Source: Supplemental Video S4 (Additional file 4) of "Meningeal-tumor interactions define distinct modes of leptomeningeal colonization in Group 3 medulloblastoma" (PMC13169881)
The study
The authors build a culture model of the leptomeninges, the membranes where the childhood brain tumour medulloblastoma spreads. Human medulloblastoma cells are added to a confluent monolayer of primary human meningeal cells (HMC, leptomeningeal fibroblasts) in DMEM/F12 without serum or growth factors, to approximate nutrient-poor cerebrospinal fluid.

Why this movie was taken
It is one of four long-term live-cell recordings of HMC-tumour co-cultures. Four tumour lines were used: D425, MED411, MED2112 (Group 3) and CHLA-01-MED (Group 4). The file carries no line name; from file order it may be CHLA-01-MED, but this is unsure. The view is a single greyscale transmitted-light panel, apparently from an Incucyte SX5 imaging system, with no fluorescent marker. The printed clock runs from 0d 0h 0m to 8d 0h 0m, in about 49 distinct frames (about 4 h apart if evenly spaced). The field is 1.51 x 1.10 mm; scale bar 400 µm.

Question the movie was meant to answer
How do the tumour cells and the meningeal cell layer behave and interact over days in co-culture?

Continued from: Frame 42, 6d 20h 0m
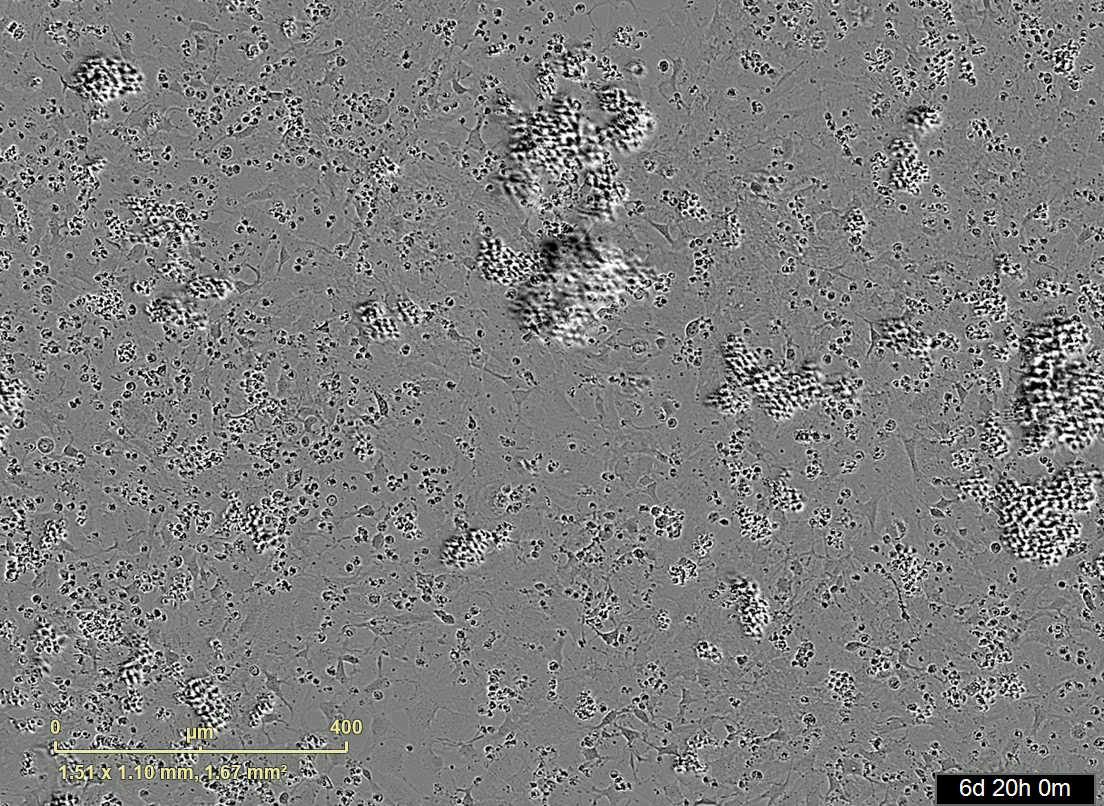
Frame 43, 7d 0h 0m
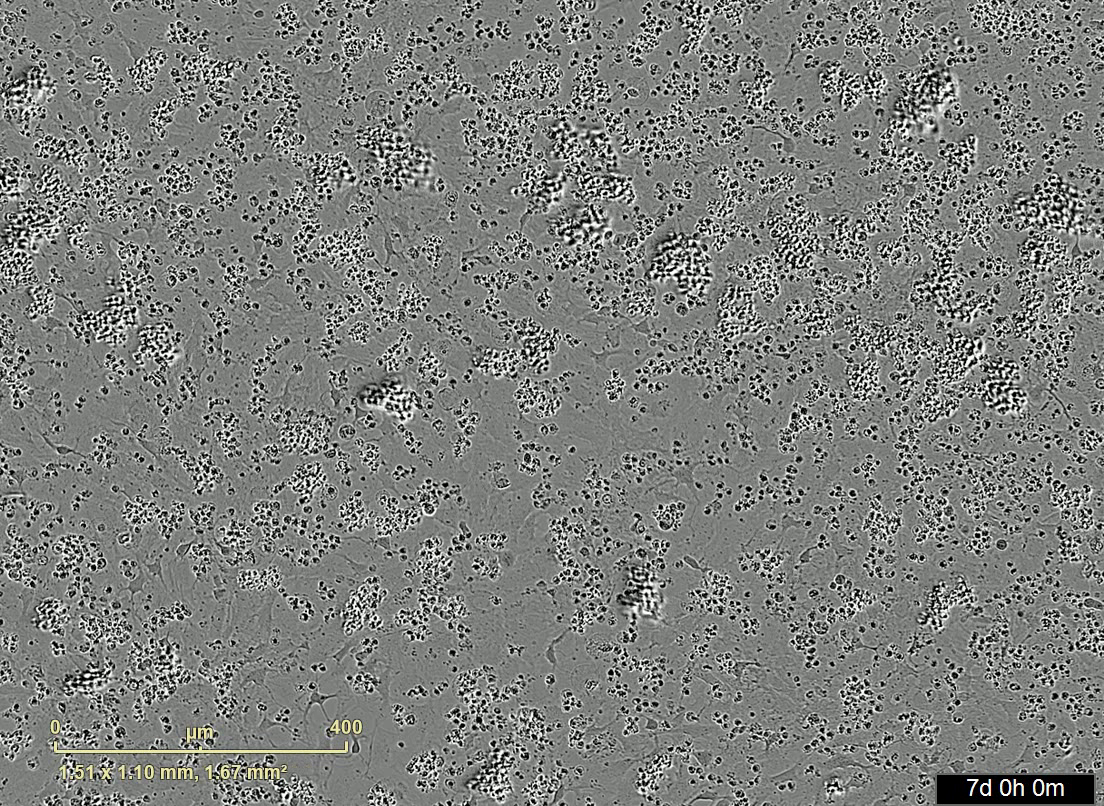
A fourth abrupt redistribution spreads the tumour material over nearly the whole meningeal layer, and this time the area covered by tumour bodies rises by about 40%. The upper-central and right-hand rafts are gone, leaving clumps mostly about 100 µm across or smaller, while dense singles, chains and rosettes now cover areas that were sparse 4 h ago, including much of the upper right. Rafts breaking up would supply some of these, and the rest probably washed in from elsewhere in the well. Two companion recordings are also clearly disturbed in this interval, and the third stays unsettled, which again points to plate handling. Division could not add so many in this time, so the higher density is not growth.

Only weak contacts can have held the larger rafts together, so their cohesion was less durable than I suggested at 6d 16h. Many bodies are round and separate, but most are shrunken, with dark cores near 7 µm, so much of what washed in was probably already dying or dead.

The HMC still lie spread between the clumps. A large, pale granular cell over 30 µm wide above the centre apparently keeps its place, so it is probably anchored, which favours a fibroblast without proving it.

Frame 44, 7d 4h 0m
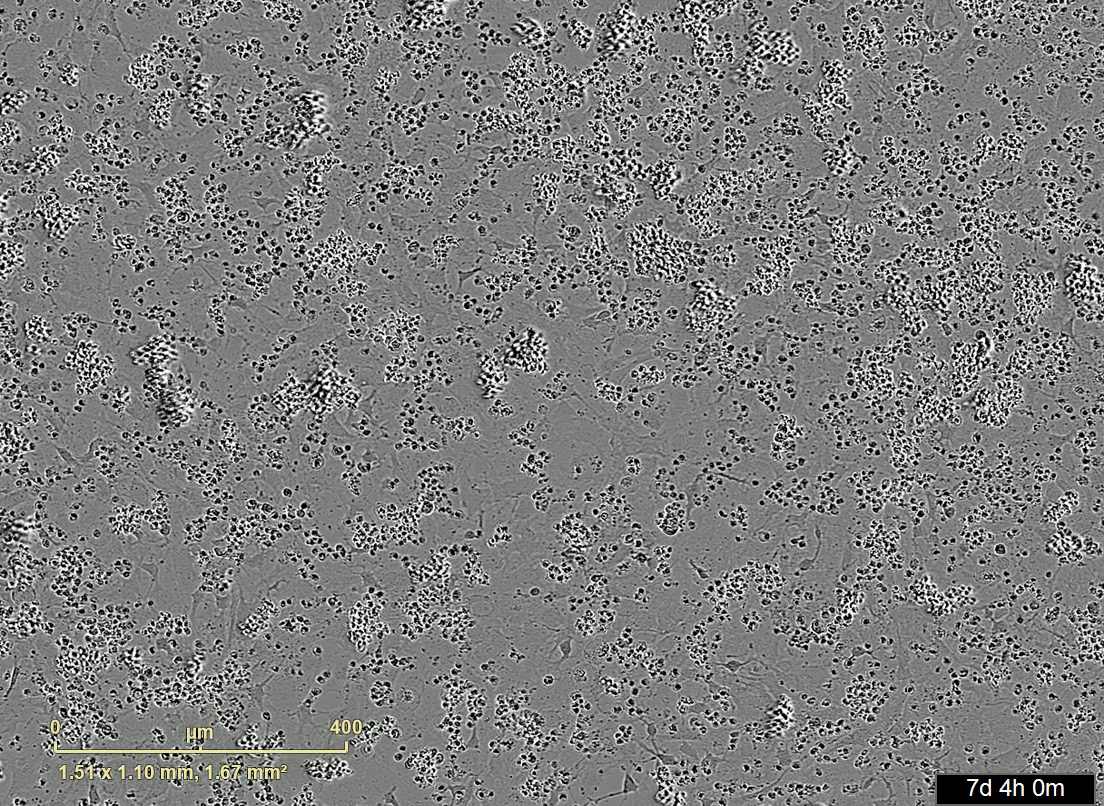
The tumour material settles again after the fourth redistribution, with loose bodies gathering into groups while the thickest clumps still wander. Scattered singles draw into chains and rosettes with clearer spaces between them, especially at left and lower left, which fits cell-cell stickiness plus gentle drift, as after 6d 8h. Several flat groups at upper left, near the centre and at the lower edge keep their places. The thick, blurred clumps do not: those at upper left and left of centre are gone, and others lie elsewhere, including an elongated one about 130 µm long that may be two neighbouring clumps joined. Flat groups probably touch more fibroblast surface, but such holding has been temporary before, and 4 h of clustering is not growth.

The HMC remain spread under the cleared areas. One dark spindle cell at left looks paler and broader, and branched cells stand out in the lower half, so the fibroblasts are probably still changing shape. Fewer than one in ten isolated round bodies is near the early cell size, so sticking together need not mean that the cells are alive.

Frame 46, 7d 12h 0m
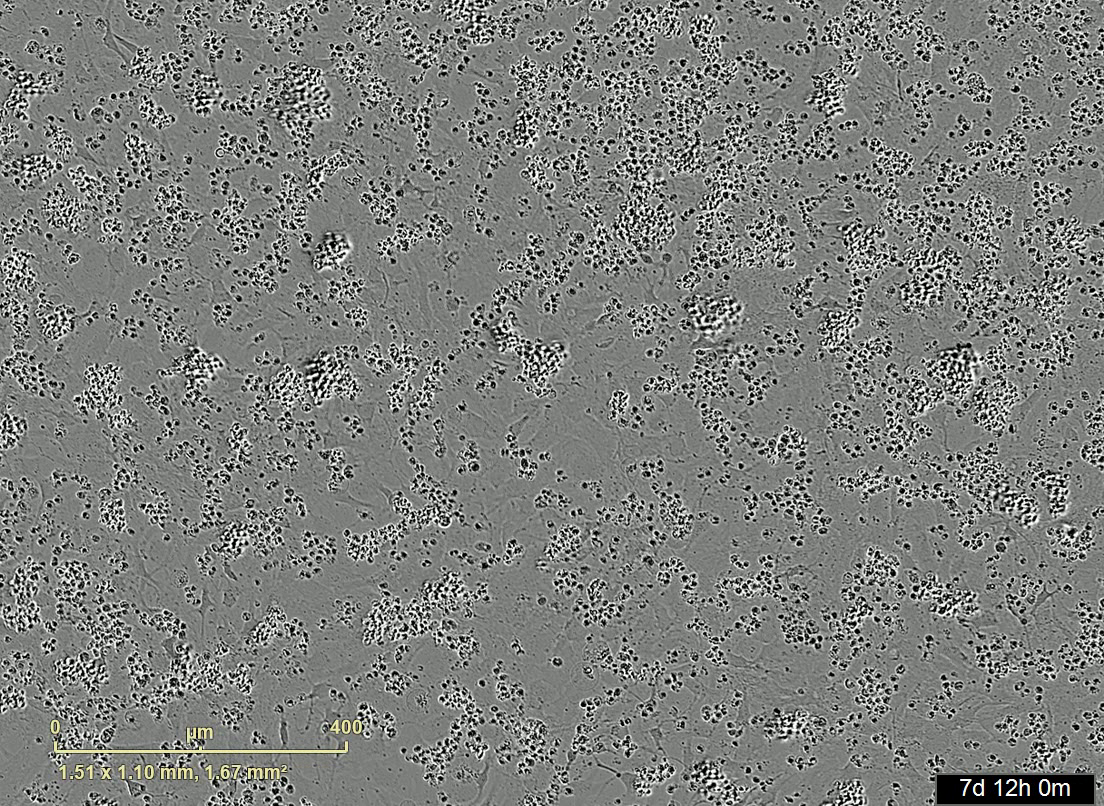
The tumour material stays in a consolidating phase, with no fifth sweep across the meningeal layer. Several groups now hold through two consecutive intervals, including the paired clump left of centre, the clump right of centre and the large right-hand group. Lodging on HMC, matrix or neighbouring groups could hold them, but earlier sweeps undid similar holding.

Cohesion acts within pieces too. The elongated left clump, about 120 µm long, shortens in place by 7d 8h, and a smaller clump lies roughly 45 µm away at 7d 12h. A flat group between the upper-left and paired clumps, about 85 µm wide, keeps its place until 7d 8h, then a thick, 50 µm clump occupies its site. It may have rounded up as it lost fibroblast contact, or a drifting clump may have landed there. Flatness therefore still does not prove durable attachment.

Spread HMC remain visible in the lanes between groups, with branched cells changing at lower right. Many tumour bodies remain round; clustering shows neither growth nor survival.

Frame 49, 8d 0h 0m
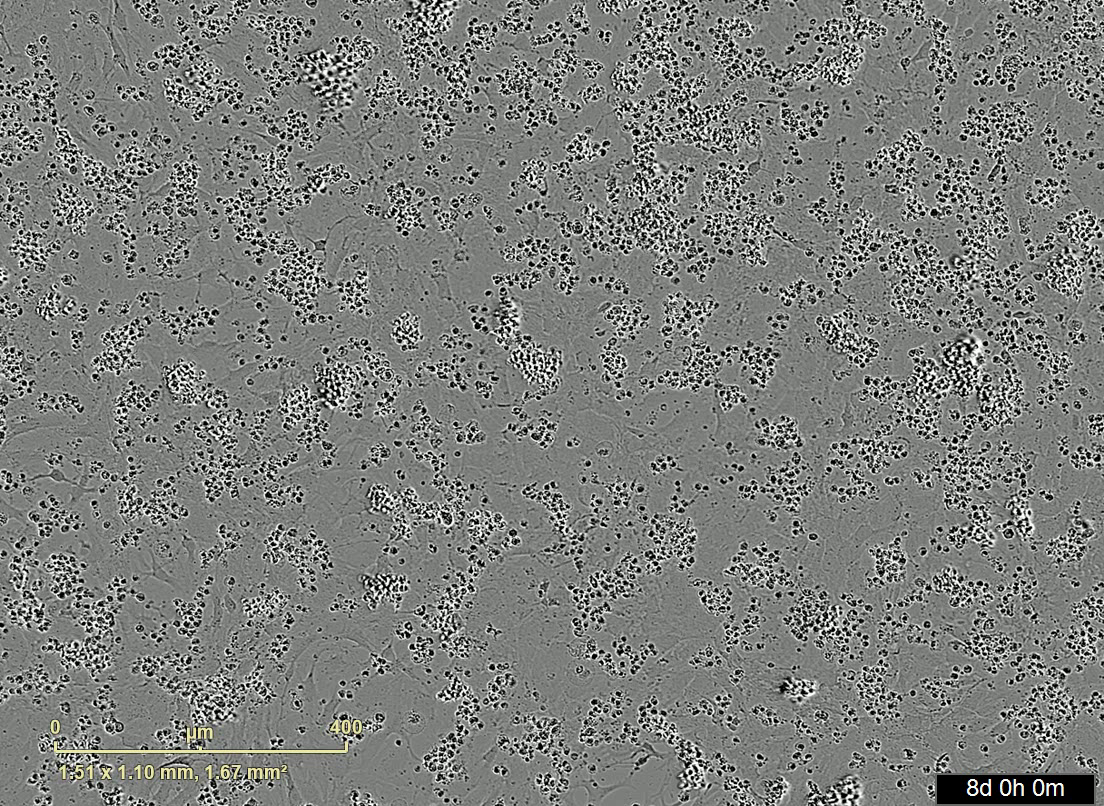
The recording ends with the tumour material still gathering loosely on a surviving meningeal layer, with no fifth sweep. Singles and rosettes coalesce into broader islands and branching chains. Several groups hold their places, including the paired clump left of centre and the large right-hand group, while the star-shaped clump farther left becomes a compact, rounded island by 7d 20h. Cohesion and local settling fit this; growth is not required.

Attachment still looks provisional. The thick upper-left clump that may have rounded up or drifted in by 7d 12h flattens by 7d 16h, so thickness is reversible, but its material has shifted or loosened by 8d. Another thick clump leaves the top left and one appears nearby by 7d 20h.

Most isolated round bodies have dark cores about 7 µm wide, against 11-12 µm at day 1, and fewer than one in ten is near the early cell size. Shrinkage is a hallmark of apoptosis in other work (PMC7723978), so the size supports day 4's reading that death outpaced replacement, though small living cells cannot be excluded without a death marker. The HMC stay spread, and dark branched cells, probably fibroblasts, keep changing shape or place at left.

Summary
Meningeal fibroblasts (HMC) form a spread, mobile layer under medulloblastoma cells that hold to one another and, more weakly, to the HMC. Over day 1 the dense tumour aggregates loosen into patches, and some cells become spindle-shaped. From 1d to 2d the patches thicken and widen in many places, mostly by 1d 12h and probably by local division plus settling; from 2d to 3d the covered area stalls while colonies compact. The HMC meanwhile close some gaps and open others; a hole beside the upper colony appears from about 2d 16h to 2d 20h. From 3d to 5d granular material spreads through colonies and then small groups, and by 4d most isolated round bodies have shrunk, which suggests death and fragmentation, though some full-sized cells persist. Between 5d 0h and 5d 4h most tumour material lifts off and resettles as rafts up to 450 µm across. Further abrupt redistributions come by 6d 8h, 6d 20h and 7d 0h. Companion recordings are disturbed in these later intervals too, so plate handling or medium change is the likely trigger. Loose bodies regroup after several of these, and from 7d 0h to 8d they gather into islands and chains. The HMC remain spread to the end.

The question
The movie answers partly. It clearly shows that the HMC layer survives eight days in serum-free medium with tumour cells and keeps remodelling (compare 0d, 5d, 8d). Tumour cells settle on it, some spread (1d), and their colonies expand (1d to 2d), then stall and turn granular. Most are later held weakly: material moves in mass while HMC stay (5d 0h to 5d 4h; 6d 16h to 7d 0h), whereas the companion cultures move less in the same intervals. The field holds far more tumour bodies at 8d than at 0d, but import at 7d 0h prevents reading this as net growth, and most isolated bodies are shrunken (dark cores about 7 µm at 8d, 11-12 µm at 1d). Viability, division rate, invasion and HMC-derived support remain untested, as there is no death marker, lineage label or tumour-only control.

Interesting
1. Neighbouring groups differ in fate: between 4d 4h and 4d 12h one turns granular while another stays intact. Clonal state or local HMC contact could set survival. The difference is clear; death is moderately likely. Test with a caspase reporter, barcoded tumour cells and tumour-only wells.

2. Colonies that grew in place for days come off by 5d 4h, often as cohesive rafts, after most isolated bodies have shrunk, while HMC stay. Lost adhesion could release clusters able to seed new sites in cerebrospinal fluid. Release is certain, but flow probably triggered it and the material may be mostly dying. Test with controlled shear at set days, integrin and cadherin blockade, and replating of released rafts with viability stains.

3. Unusually large, round granular cells, about 22 µm across, are already present by 1d 4h to 2d and persist to 5d; some later ones reach about 28 to over 30 µm, and one apparently keeps its place through the 7d 0h redistribution. Because they precede most of the granular change, debris uptake by HMC cannot easily explain the early ones; swollen or polyploid tumour cells, or rounded HMC, could. Identity is uncertain. Test with differently labelled HMC and tumour cells, a pH-sensitive debris dye and DNA staining.

